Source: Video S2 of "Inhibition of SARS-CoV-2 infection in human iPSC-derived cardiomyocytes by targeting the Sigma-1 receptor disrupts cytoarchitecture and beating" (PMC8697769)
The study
The authors use cardiomyocytes derived from human induced pluripotent stem cells (hiPSC-CMs, used at days 30 to 40 of differentiation) to ask what inhibiting the Sigma-1 receptor, an endoplasmic reticulum chaperone, does to SARS-CoV-2 infection and to the cells themselves. The inhibitor is the antagonist NE-100 (1 µM); the control is vehicle (DMSO).

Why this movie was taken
It is one of four representative videos for the beating test, recorded for each condition at baseline and after 48 h. This one is a baseline recording. From the file order it is probably the culture assigned to NE-100, before the drug; the caption does not say so. Cells are a monolayer plated at 18,000 per well in 96-well plates, filmed on an Operetta high-content imager. Single greyscale transmitted-light panel, no fluorescent marker and no virus mentioned for this test. Frame interval, duration and scale are not given.

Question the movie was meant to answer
Do the cells in this monolayer contract spontaneously at baseline, and if so how often and how synchronously?

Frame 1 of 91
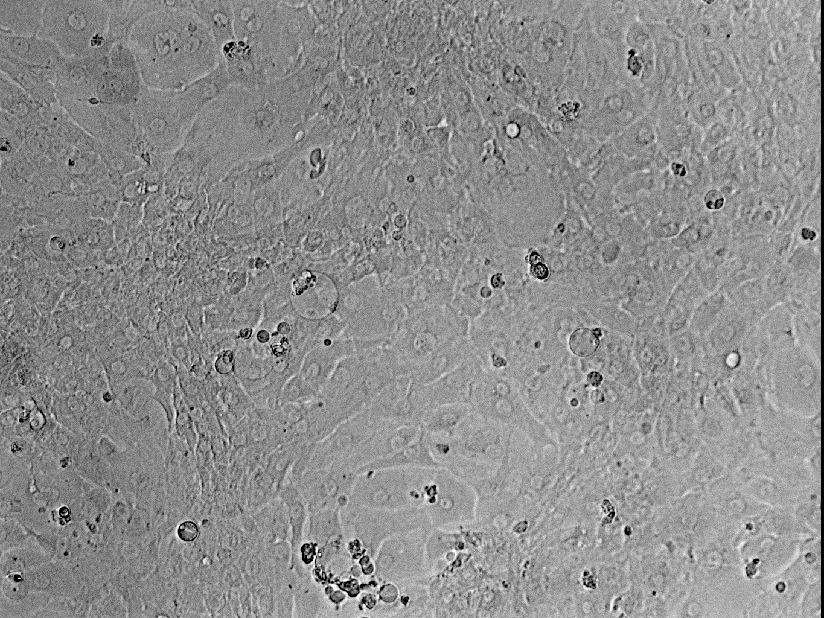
The heart muscle cells form a continuous sheet, and that contact is what could let them beat as one tissue. In hiPSC-CMs generally, immature cells depolarize on their own through pacemaker currents and calcium cycling. Each action potential lets calcium in through L-type channels, ryanodine receptors release more from the sarcoplasmic reticulum, and myofilaments shorten until SERCA and the sodium-calcium exchanger clear the calcium. Gap junctions pass the excitation to neighbours. The Sigma-1 receptor sits in the ER membrane and is known to modulate calcium release and ion channels, so blocking it could plausibly alter rate or force; this recording gives the starting point, probably before NE-100.

The sheet is nearly confluent but uneven. Broad, thin cells with pale cytoplasm and round nuclei with visible nucleoli, some apparently binucleate, lie among crowded, coarse-textured, partly aligned regions that may be richer in contractile material. The flattest cells could be spread cardiomyocytes or residual non-muscle cells; without a marker I cannot tell. Dark, granular rounded bodies and clear blisters on the sheet are probably dead cells and blebs, common in such cultures, while most cells remain attached. A single frame cannot show contraction, so whether these cells beat, and together, is still open.

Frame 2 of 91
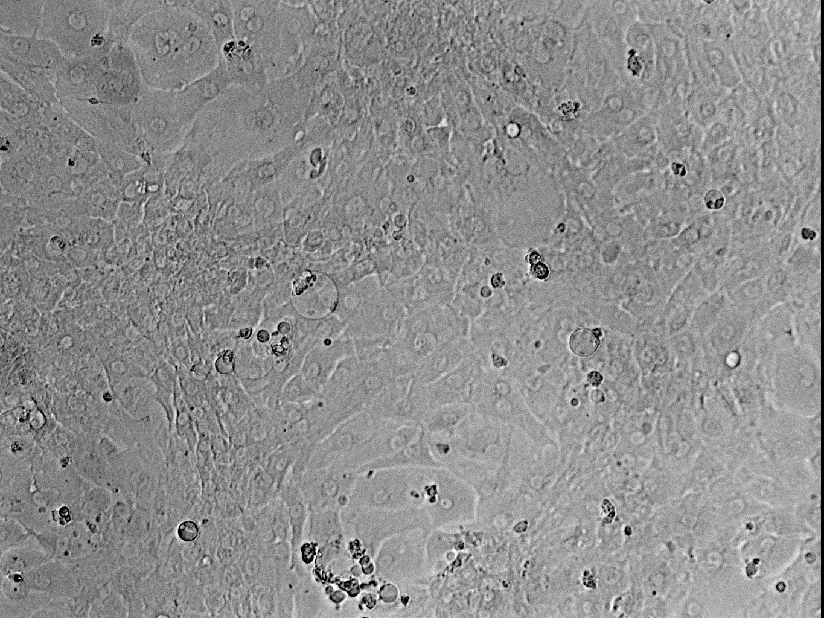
The sheet made no clear contraction between these two frames. In the crowded, aligned region on the left, where coordinated shortening should be easiest to see, the long cell borders, nuclei and attached rounded bodies keep their spacing. The faint differences in cytoplasmic texture and border contrast are too small to separate from image noise or a slight focus change.

The cells could be in the resting phase between beats, with cytosolic calcium low and few myosin heads bound to actin, or held at a steady state of shortening, or not beating at all. Rest is the simplest reading, but the frame interval is not given, so one pair cannot decide, and it says nothing yet about rate or synchrony. If a beat does come, the dead cells and blebs attached to the sheet should be carried along with it, and comparing their movement between regions would show whether contraction is local or shared.

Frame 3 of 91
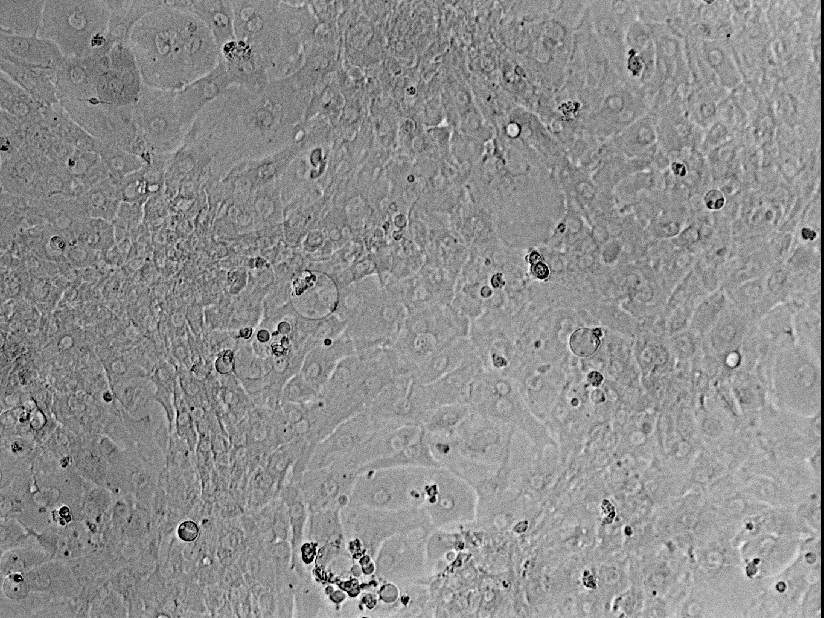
The sheet still shows no clear contraction, so the cells remain mechanically quiet across these first three frames. In the crowded, aligned region on the left, the dead cells and blebs riding on the sheet keep their spacing, and the long cell borders neither shorten nor bend toward a common point. Some nuclear outlines and cytoplasmic texture there look slightly crisper. Because this comes without sideways movement, I would put it down to a small focus difference, though a slight change in cell thickness could look the same.

This fits a pause between beats, when SERCA and the sodium-calcium exchanger would be keeping cytosolic calcium low and the myofilaments relaxed, but a non-beating sheet fits equally well. With the frame interval unknown, three still frames cannot separate a slow rhythm from no rhythm.

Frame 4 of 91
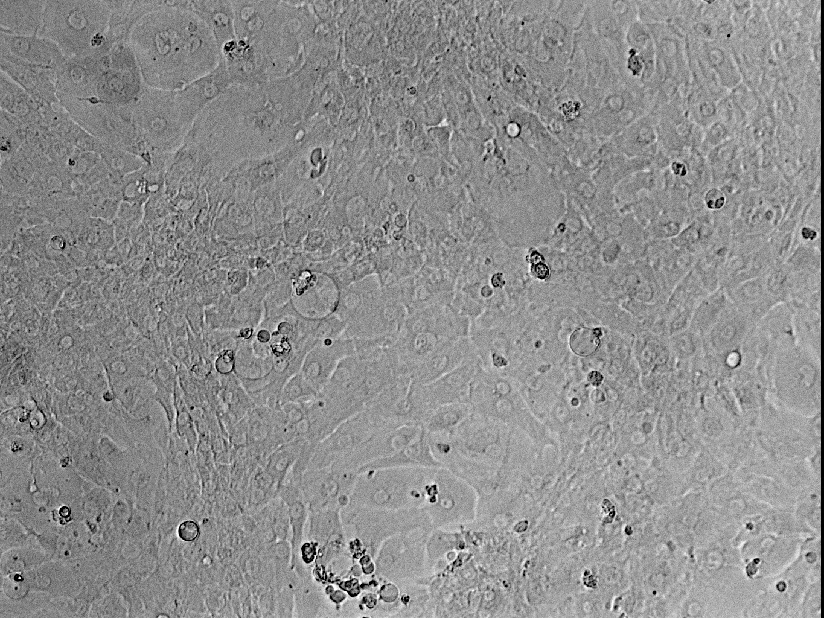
The sheet shows its first faint change of state, possibly a small early or late part of a contraction, but too weak to call a beat. Cell borders and nuclei in the crowded, aligned region stand out a little more than in frame 3, and some dead cells and blebs riding on it change their shading, two of them with a clearer bright centre. The flatter right side changes to nearly the same degree, although its smoother texture makes this harder to see. The whole field also drifts very slightly, and no region pulls clearly against its neighbours.

A change shared by both sides suits a coupled sheet in which calcium rises or falls everywhere together, leaving some residual tension between myosin and actin. A small whole-field focus shift would look the same, because it too would reach both sides at once. A return to the earlier appearance, repeated, would support beating; a lasting change would favour focus drift.

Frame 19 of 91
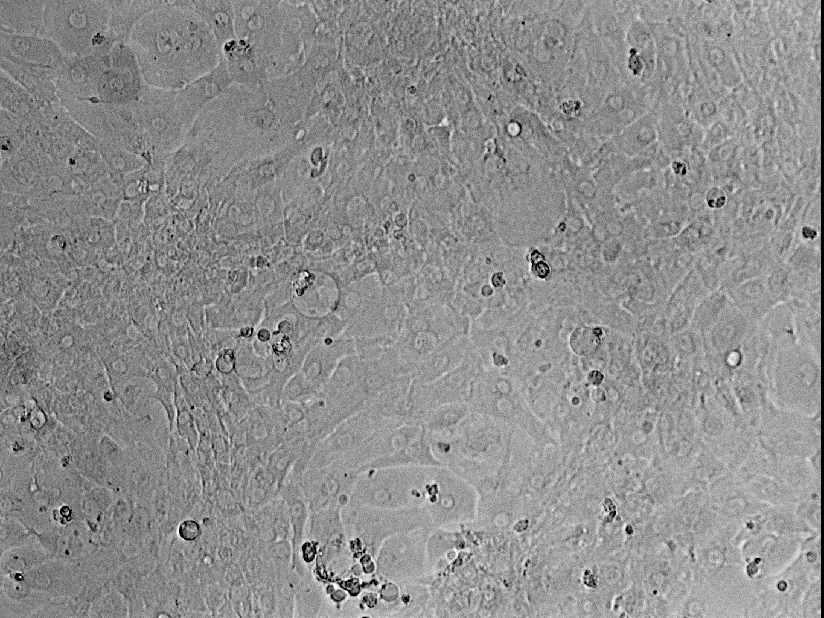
The sheet contracts spontaneously: twice in this interval, at frames 15 and 18, its cells changed together for a single frame and then returned to rest, as they have by now. On the right, borders and nuclei became clear and a dark oval body stood out; on the left the crowded cells changed just as strongly in the same frames. Dead cells riding on the sheet were carried sideways, some by roughly a tenth of a nuclear width, in different directions in different places. Local pulls of this kind are what shortening cells do to their neighbours, and a plain focus jump or stage shift would not give them.

The faint change of frame 4 was gone one frame later and came back at frames 7, 10 and 13, at about a tenth of the full size. These may be exposures that caught only the edge of a beat, or much weaker beats. The likely cause is a calcium transient, with L-type entry triggering ryanodine-receptor release and SERCA and sodium-calcium exchange then relaxing the myofilaments. Gap-junction coupling would explain why the whole field takes part. Between events the tissue keeps its layout.

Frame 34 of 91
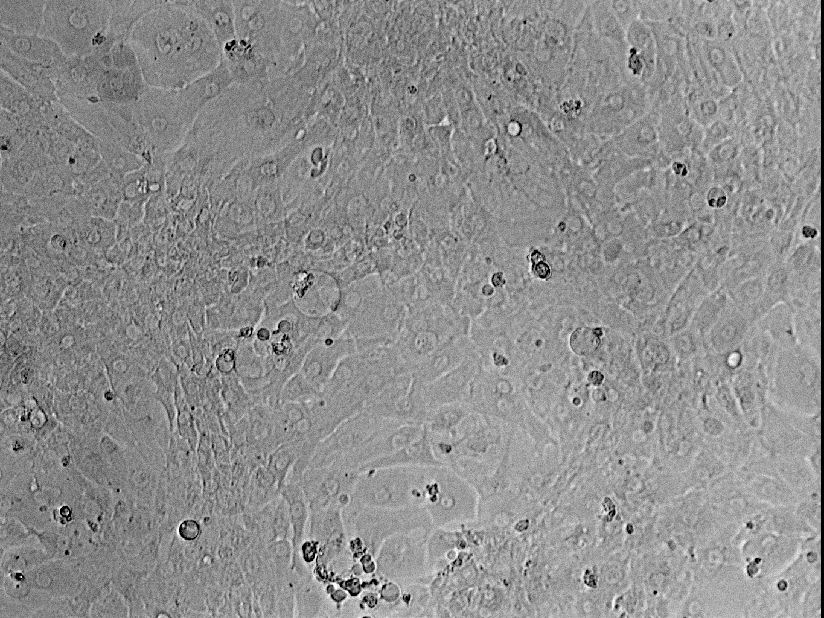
The sheet beats repeatedly, and both sides contract in the same frames. Since frame 19 it has contracted fully at frames 21, 23 and 26, then reached about four fifths of that change at 28, half at 31 and a fifth at 34, the current frame. Each time it was back at rest one or two frames later. The dead, granular body at the edge of the crowded region follows this, clear at 31, soft for two frames and clear again now, while right-hand cells show partly sharpened outlines in the same frames. Other dead cells are again dragged in directions that differ from place to place.

Pacemaker depolarization driving calcium release and reuptake would explain the repetition, with gap junctions spreading each excitation within one frame. The shrinking size since frame 26 could mean weakening beats. More likely the exposures are catching each beat at a slightly different moment, because the spatial pattern of the partial states stays nearly the same while its size slides smoothly. Beats appear every two to three frames, but without the frame interval this gives no rate, and the short two-frame intervals could be early beats or missing frames.

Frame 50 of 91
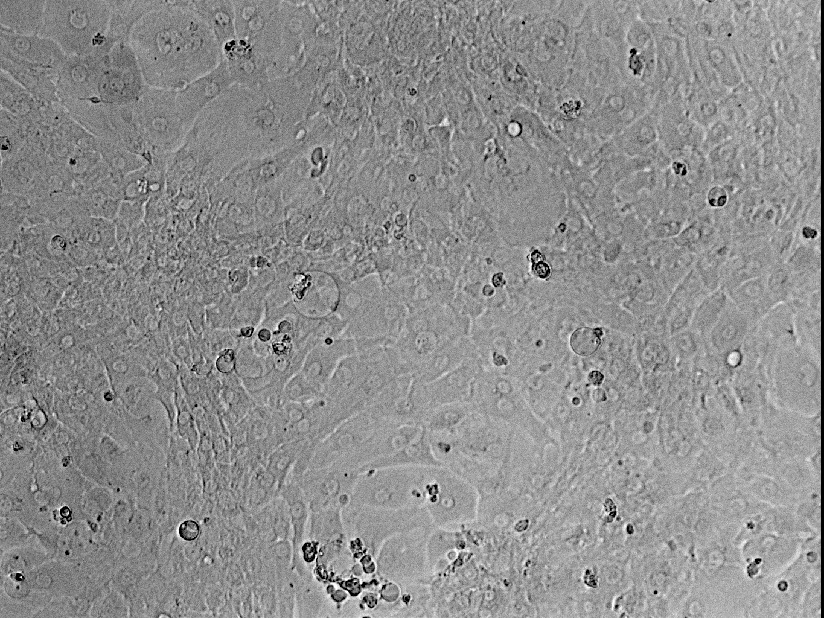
The sheet keeps beating, and its contractions have returned to full size after a stretch of near silence. From frame 35 to 39 only faint changes appear, the clearest at 38. Strong whole-field contractions follow at frames 40, 43, 46 and 49, each in one frame, and the current frame is back at rest. The three-frame spacing repeats exactly through these four events. Left-hand crowded cells and right-hand cells change together each time, so no conduction delay as long as a frame separates them.

The dead cells and blebs are tugged by the contractions and return to the same places, by up to roughly a tenth of a nuclear width and in a pattern that repeats almost identically from beat to beat. Such repeatability suggests that the same strong and weak patches of cells pull against each other each time, as expected when the layout of contractile cells and attachments is fixed. The quiet stretch may be a pause in pacemaking, or exposures that caught only the edge of each beat; the faint change at 38, two frames before the first strong one, favours the second.

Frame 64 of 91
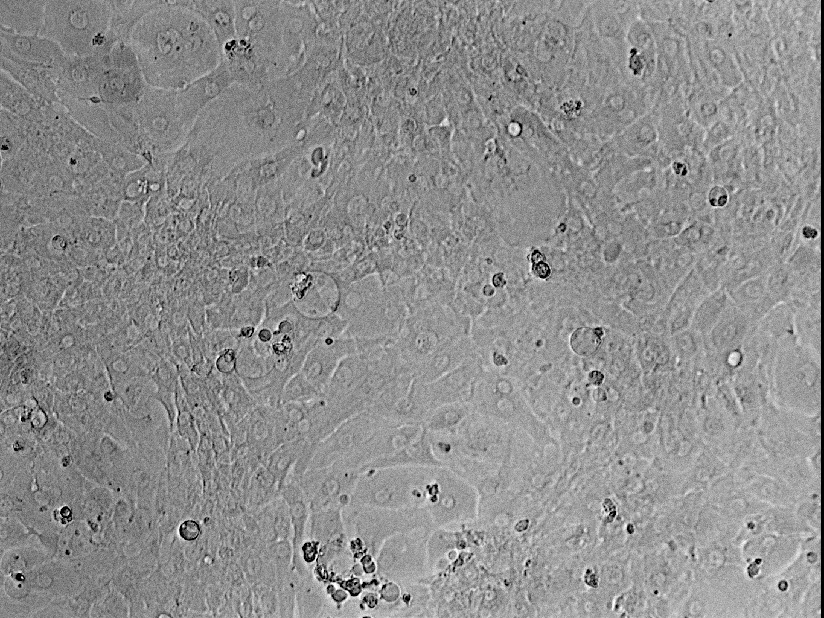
The sheet contracted five more times in this interval, at frames 52, 54, 57, 60 and 63, so beating continues without a break. The first four were full-sized; at frame 63 the change was only about three fifths as large, and the current frame is almost back at rest. Left and right cells took part in the same frames. The dead cells on the crowded, aligned region were pulled sideways with each beat and came back, and there is no lasting shortening, detachment or new cell death that I can identify. Calcium is therefore probably released and cleared each time without leaving the myofilaments contracted.

The partial state at 63 has almost the same spatial pattern as the partial state at frame 31, half a movie earlier. Some patches had changed by most of their full amount while others had hardly begun or had nearly finished. The same intermediate shape after many beats suggests a fixed order in which parts of the sheet contract or relax, with differences shorter than one frame. It also argues that 63 was one moment within a normal beat rather than a weak one.

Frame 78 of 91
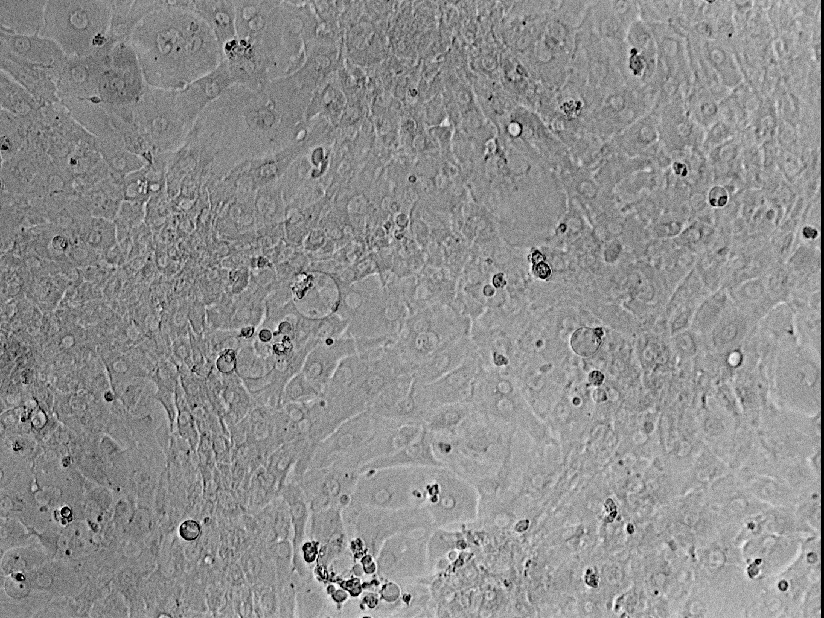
The sheet shows three more strong contractions since frame 64, at frames 69, 72 and 75, and has been close to rest since frame 76. The first was about three fifths of full size, the other two nearly full. The loss after 75 was complete within one frame, and only a faint whole-field change, about a tenth of a beat, is present now; a similar faint one came at frame 67, just before the strong run. Right-hand cells, the dark oval body and the crowded left side all took part together.

The partial contraction at frame 69 is informative. On average it went as far as the one at 63, but different patches led: regions well advanced at 63 lagged at 69, and the reverse. A sheet that contracts along one sequence of shapes and relaxes along another would do this, so one frame probably caught shortening and the other relaxation. A focus jump of a given size should pass through the same appearance both ways. Together with the repeated tugging of attached dead cells, this makes beating the best explanation, although the frames alone do not show which of the two is the upstroke.

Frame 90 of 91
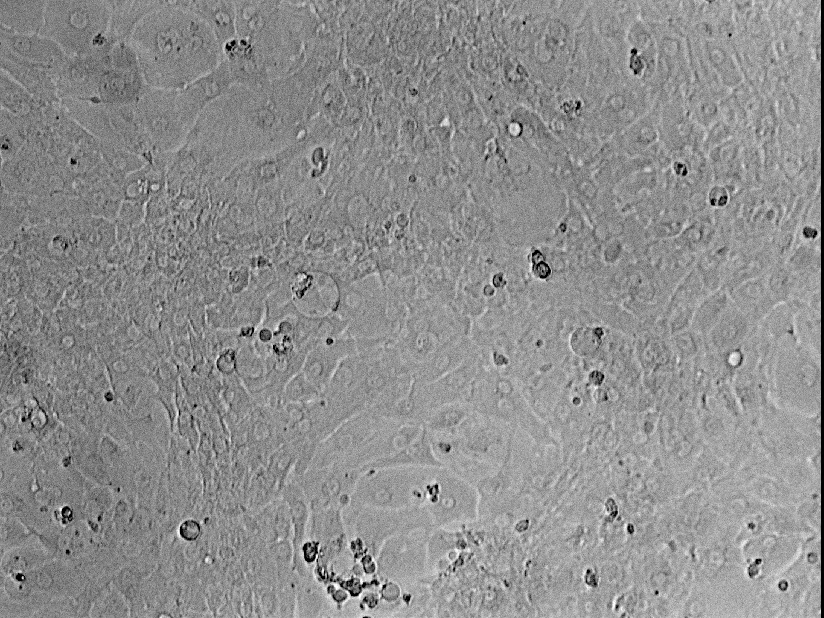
The sheet contracts strongly twice more, at frames 87 and 89, after a stretch of eleven frames with only faint activity, and is nearly back at rest now. The faint changes were not random: following frame 78 they recurred at 81 and 84, three frames apart and growing from about a tenth to a fifth of a full beat, and the strong contraction came three frames later. The sheet was therefore probably still beating throughout, with exposures falling at the weak edge of each beat, although truly weak beats that regain strength would also fit.

Neighbouring cells switch together within one frame and the left side changes in the same frames, as expected if gap junctions spread each excitation and calcium rises and is cleared each time. The dead cells and blebs are again displaced in differing directions and return, so the sheet pulls on itself as well as changing clarity. The two-frame interval at the end could be an early beat or a missing frame. The layout is unchanged since frame 78, with no detachment. Beating is well supported at baseline across the whole field; its rate per minute cannot be read without the frame interval.

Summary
The heart muscle cells contract spontaneously as a coupled sheet. In hiPSC-CMs, calcium transients need L-type entry, ryanodine-receptor release and SERCA reuptake (PMC3069979), and gap junctions generally spread excitation; here only the mechanical result is visible. Contractions are clear at frames 15, 18, 21, 23, 26, 28, 31, 40, 43, 46, 49, 52, 54, 57, 60, 63, 69, 72, 75, 87 and 89, with a small one at 34. Each fills essentially one frame, and the sheet then returns to rest.

During a beat, dead cells riding on the sheet are pulled up to roughly a tenth of a nuclear width, in directions that differ from place to place and repeat almost identically from beat to beat. Borders and nuclei also change clarity, so cells probably thicken as they pull. The sheet stays attached, without sustained shortening. Baseline calcium handling thus appears compatible with repeated relaxation, though calcium was not imaged.

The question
Yes, the monolayer beats at baseline. Repeatable local tugging in different directions is hard to explain by focus jumps or stage movement. Clear beats come every two to three frames, averaging nearly three within runs. Faster beating could be aliased to this spacing, and without a frame interval no rate in beats per minute follows. Two-frame intervals may be early beats or missing frames.

All parts of the field take part in the same frames, so the sheet is synchronous to within one frame. Regions differ slightly in how far they have got when a beat is caught part-way, so they are not perfectly simultaneous.

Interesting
First, the apparent pauses at the start, near frames 35–39, 64–68 and 76–86, contain faint whole-field changes, roughly a tenth to a fifth of a beat, at 4, 7, 10, 13, 38, 67, 78, 81 and 84. Their three-frame spacing suggests that the pacemaker keeps running while exposures catch only the weak edge of each beat. Confidence is moderate; truly weak beats would look similar. Faster filming with calcium or voltage dye would decide.

Second, the partial contractions at 63 and 69 are equally large on average but differ in which patches are advanced, while 63 closely matches 31. The sheet probably contracts and relaxes through different sequences of shapes, perhaps because excitation spreads or cells relax at different speeds. Confidence is moderate. Fast filming with voltage dye would show whether conduction or relaxation sets the order.

Third, pulling is uneven. Debris on one very broad cell hardly moves, while dead cells on nearby tissue are clearly dragged. The broad cell could be a non-muscle cell, a weakly contracting cardiomyocyte, or a cell firmly held by its substrate. I am fairly sure of the mechanical difference, not of identity. Troponin T, vimentin and connexin-43 staining with traction force microscopy would link cell type to force.

